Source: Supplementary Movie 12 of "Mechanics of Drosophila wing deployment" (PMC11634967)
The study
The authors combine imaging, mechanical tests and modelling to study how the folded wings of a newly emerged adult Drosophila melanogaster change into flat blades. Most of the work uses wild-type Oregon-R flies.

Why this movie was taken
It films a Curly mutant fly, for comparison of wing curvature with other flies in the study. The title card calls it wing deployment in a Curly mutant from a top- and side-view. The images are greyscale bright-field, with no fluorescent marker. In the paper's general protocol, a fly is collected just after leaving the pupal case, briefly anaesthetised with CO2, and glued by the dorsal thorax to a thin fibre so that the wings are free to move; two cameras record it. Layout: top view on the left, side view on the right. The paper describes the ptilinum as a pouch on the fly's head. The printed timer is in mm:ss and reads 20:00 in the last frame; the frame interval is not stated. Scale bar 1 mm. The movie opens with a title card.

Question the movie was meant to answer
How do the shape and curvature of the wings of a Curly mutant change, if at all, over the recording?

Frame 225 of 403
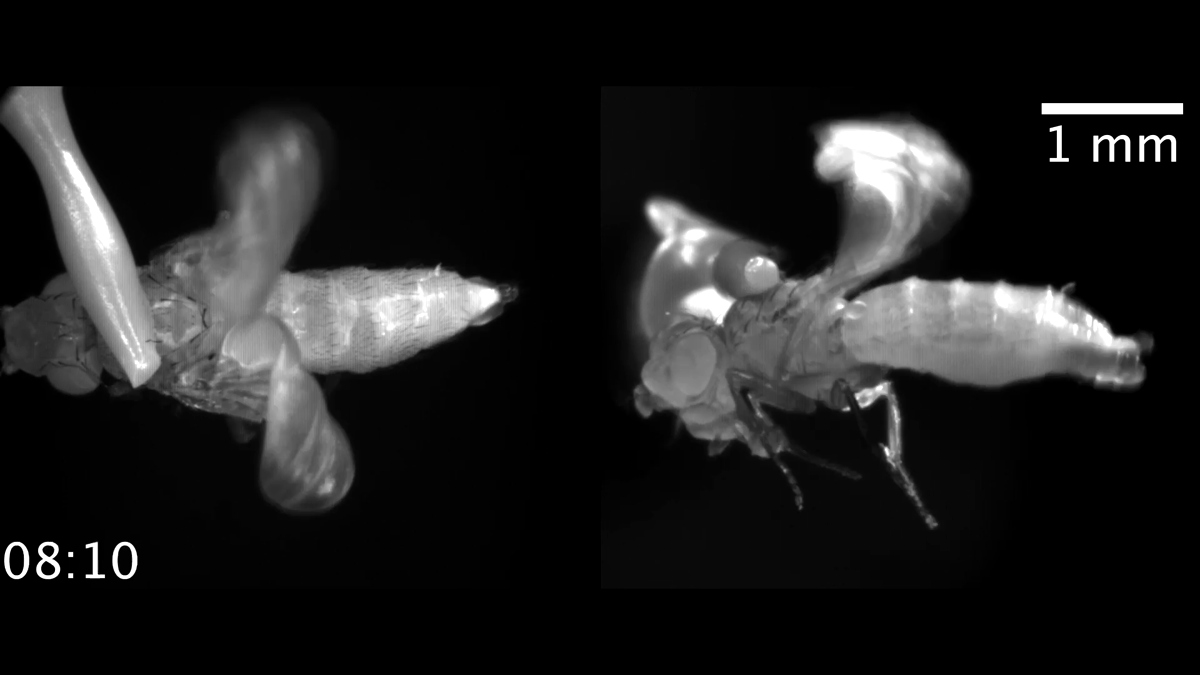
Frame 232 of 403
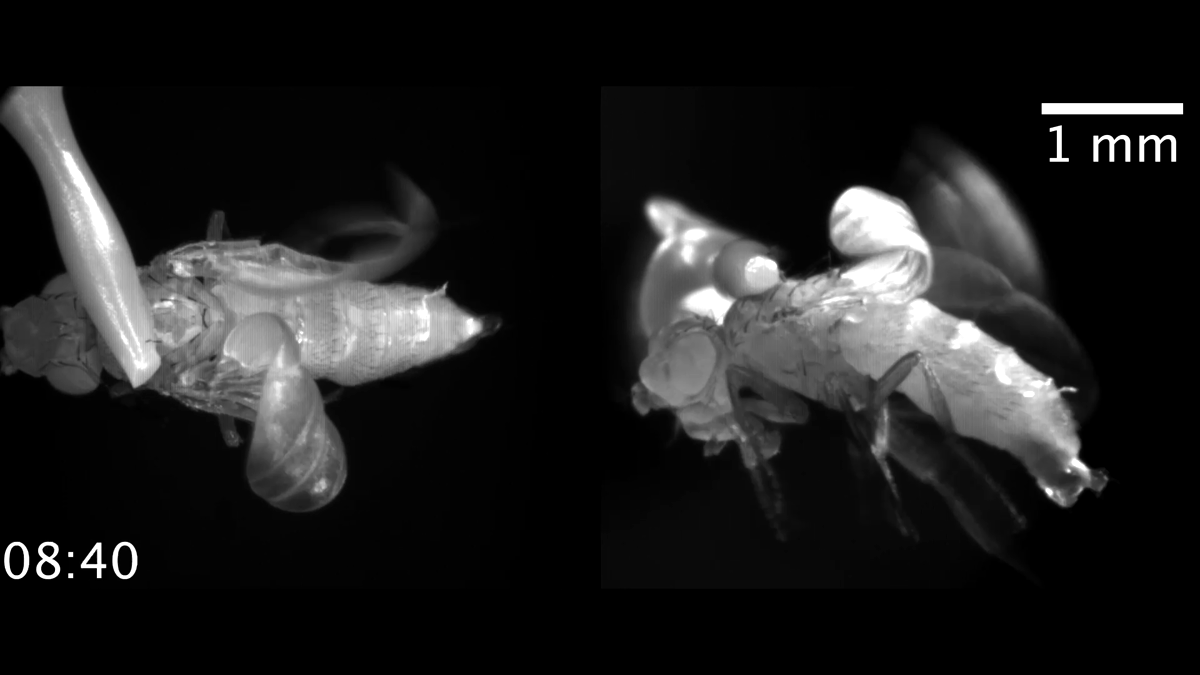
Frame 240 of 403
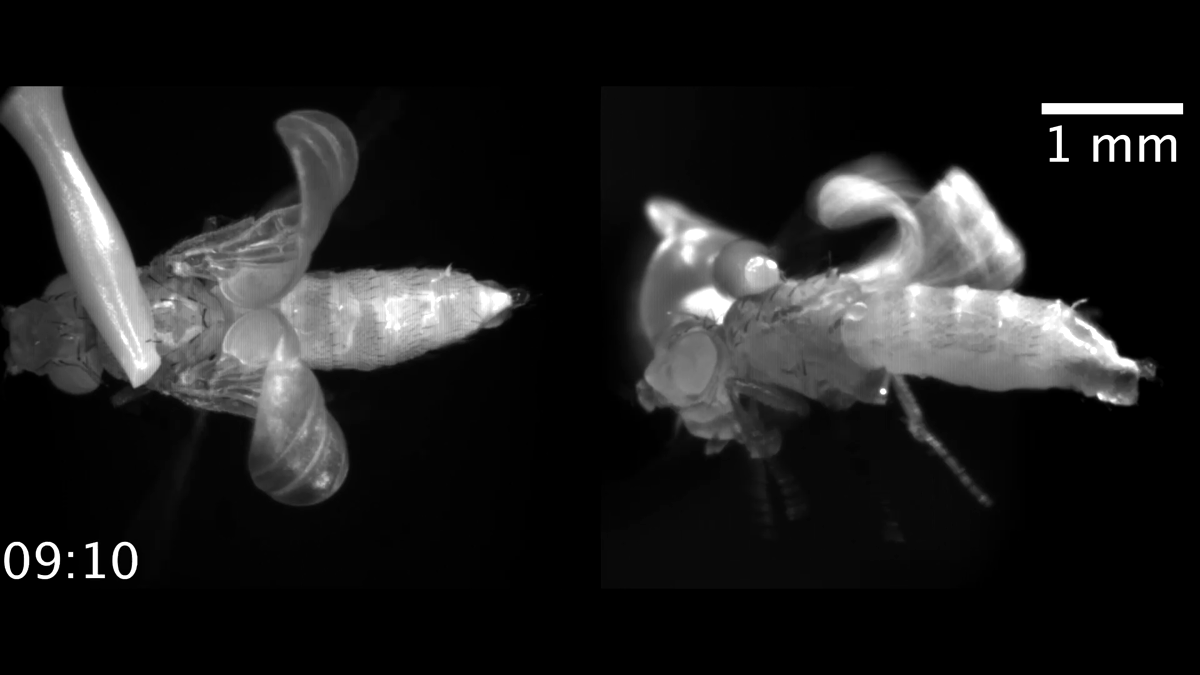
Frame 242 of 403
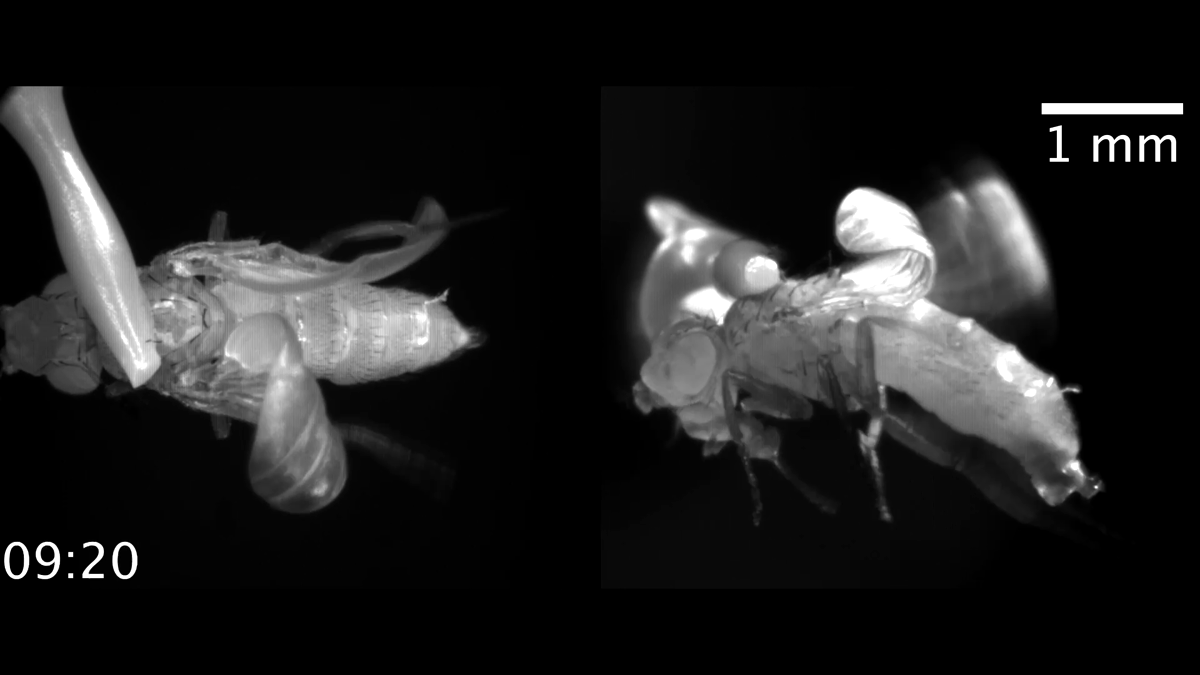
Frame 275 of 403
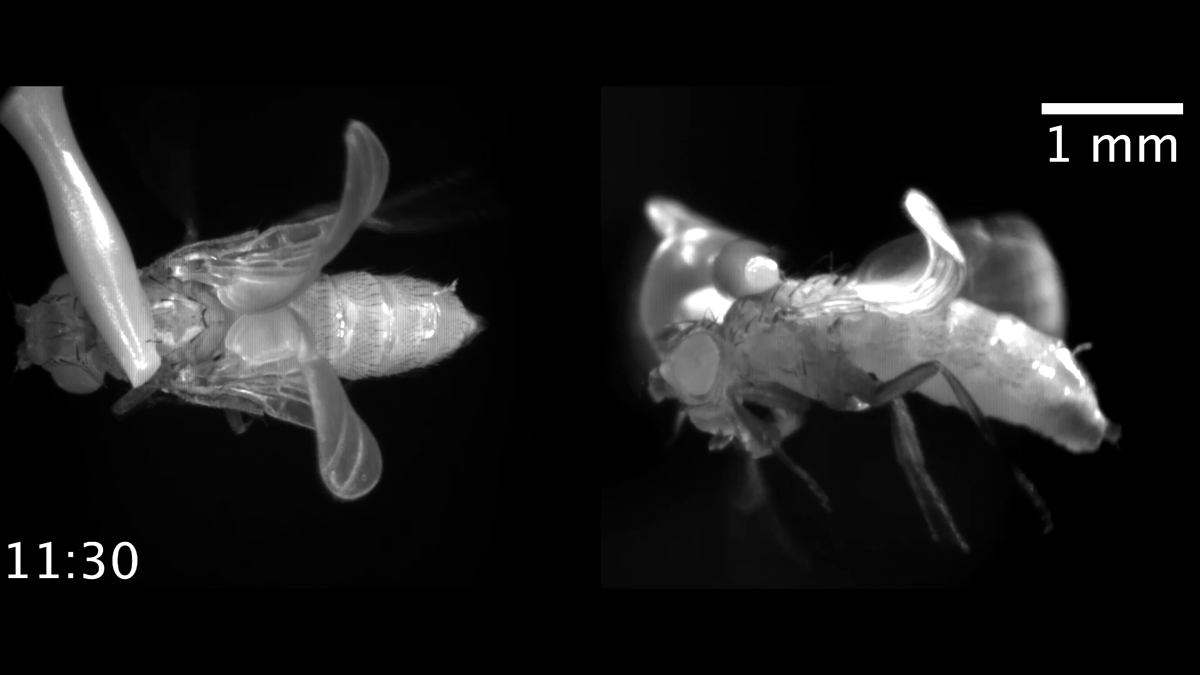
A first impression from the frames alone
The resting curl changes form as the ptilinum collapses. At 09:20-09:30 the near blade is a broad paddle from above and doubles back toward the head in profile. By 11:00 both blades are narrower from above and the near tip stands more upright, and this form then persists. The change is bilateral and falls in the interval when the head dome flattens. Loss of internal pressure could trade lengthwise bending for rolling across the blade, since a thin sheet resists strong curvature in two directions at once. Hinge twist during the flicks in this interval is the main alternative.

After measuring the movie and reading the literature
A Curly wing's coil loosens as pressure falls
In one Curly fruit fly both curled wing ends look narrower from above, and the nearer one more upright, over the minutes when the inflated pouch on the head shrinks; a partly loosened curl plus wings moving toward rest is the likeliest reading, and a switch to a crosswise roll is untested.

A newly emerged fly inflates its wings with blood under pressure; a pouch on the head, the ptilinum, bulges while pressure is high. In this Curly mutant the wings coil upward as they open. The first reader saw both wing ends become narrower from above and more upright as the pouch collapses, and suggested that lengthwise bending is traded for rolling across the blade.

The tests that would decide the cause are missing: 3D tracking, separate crosswise curvature, and pressure. A posture-matched comparison failed through blur.

The observation holds in 2 of 2 wings of 1 of 1 Curly fly. Top-view flap width falls from about 118 to 75 pixels (near) and 109 to 45 (far), with 141 pixels per mm, and stays low to 20:00. It begins earlier than stated, near 7:50, and ends near 12:00. The ptilinum index falls over a similar period, unevenly from 7:50 and to below 0.1 after 10:00. The large bright dome is static and apparently glue; the true ptilinum is the small bulge before the eye.

The near flap tips from about 24 to 51 degrees in profile (hand-read), so foreshortening likely contributes. But a flap of constant length fits the near width at 9 of 11 times and fails at 13:10 and 14:00, where 45 pixels are predicted and 80 seen. The views share an axis, so the fit is not independent, and the profile itself shortens by 15-20%. Crosswise rolling is therefore unneeded for much of the change but not refuted.

On the far wing the hinge to costal break distance stays nearly constant while the bend moves distally, favouring real loosening of the curl. Some of that is uncovering of an overhung edge. Posture matters too: at 4:10, with the pouch full, swept-back wings briefly take a similar form, then broaden. I put real loosening as the main component at 50%, mainly posture at 32%, crosswise trade at 12%.

The source already plots the main event: Supplementary Figure 4b shows Curly side-view curvature falling from about 3.5 to 2.35 per mm and recovering to about 2.7, while the text calls it a plateau. It also describes ptilinum deflation with pressure drop and a late transverse change in wild type, but does not join these to Curly shape.

What is left is a coincidence in time in one fly. Venting Curly flies after full deployment while tracking marked points in 3D would test it.

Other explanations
1. Mostly hinge posture (about 32%). For: at 4:10, ptilinum index 1.12, swept-back wings show an upright flap and far width 64 px, then 105 px or more from 5:10; the wing was still deploying. At 7:50 the near wing briefly narrows to 86 px and reopens by 8:00. At 13:50-14:50 a posture shift steepens the near flap reversibly. Far-wing narrowing steps across flicks (100, then 79 at 9:10, 69 at 9:30). Wild-type wings also go to rest late in Movie 1. Against: the form persists 8 min; width stays about the same through the 14:00 posture shift; hinge-to-break distance is steady.
2. Trade of lengthwise for crosswise curvature (about 12%). For: profile length falls 15-20%; simple tilt fails at 2 of 11 times; the far wing narrows more than the near; biaxial bending of thin sheets is costly (PMC4939595); wild-type wings reverse curvature slightly in the transverse direction at the very end of deployment (Suppl. Note 2). Against: tilt goes the right way and is large; arched veins in a gutter-like base are visible already at 8:00. Crosswise curvature was not measured, so this is untested, not refuted.
3. Drying, tanning or cell change independent of pressure (about 5%). Same timing possible; nothing here separates it.
4. Artefact (about 1%). Static dome does not drift, no splice seen, and both views agree on x with an offset of about 582 px.

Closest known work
Nearest: PMC11634967 (source; passages, Fig. 1 and SI pages opened). Same: the late fall in Curly side-view curvature is plotted, and ptilinum collapse with pressure drop is described. Left as new: only the top-view narrowing of 2 of 2 wings and its coincidence with ptilinum shrinkage in 1 fly.
PMC4654585 (Hurd 2015; passages opened): Curly = duox; cites Waddington's proposal of unequal contraction of the two surfaces in drying. Differs: no time course of partial uncurling in the passages read.
PMC4939595 (passages opened): biaxial bending of thin sheets costs in-plane stress. Same principle; not wings at eclosion.
PMC5225594 (Cysu; search opening only): wings fail to expand; not curl relaxation.
No paper on partial uncurling of Curly wings at deflation was found in five searches (open literature only).

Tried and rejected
Automatic notch detection on the top view leaked into overhangs and background; replaced by hand reading. Mean intensity before the eye as ptilinum measure was contaminated by the static dome; replaced by template projection. Matching folded-back postures before and after deflation failed through blur and few frames. The constant-length tilt model was kept only as a partial account: it fails at 2 of 11 times and is not independent. Movies 1, 5, 6, 10, 13 as controls: no Curly fly; Movie 13 shows half-deployed wild-type wings refolding, a different event.

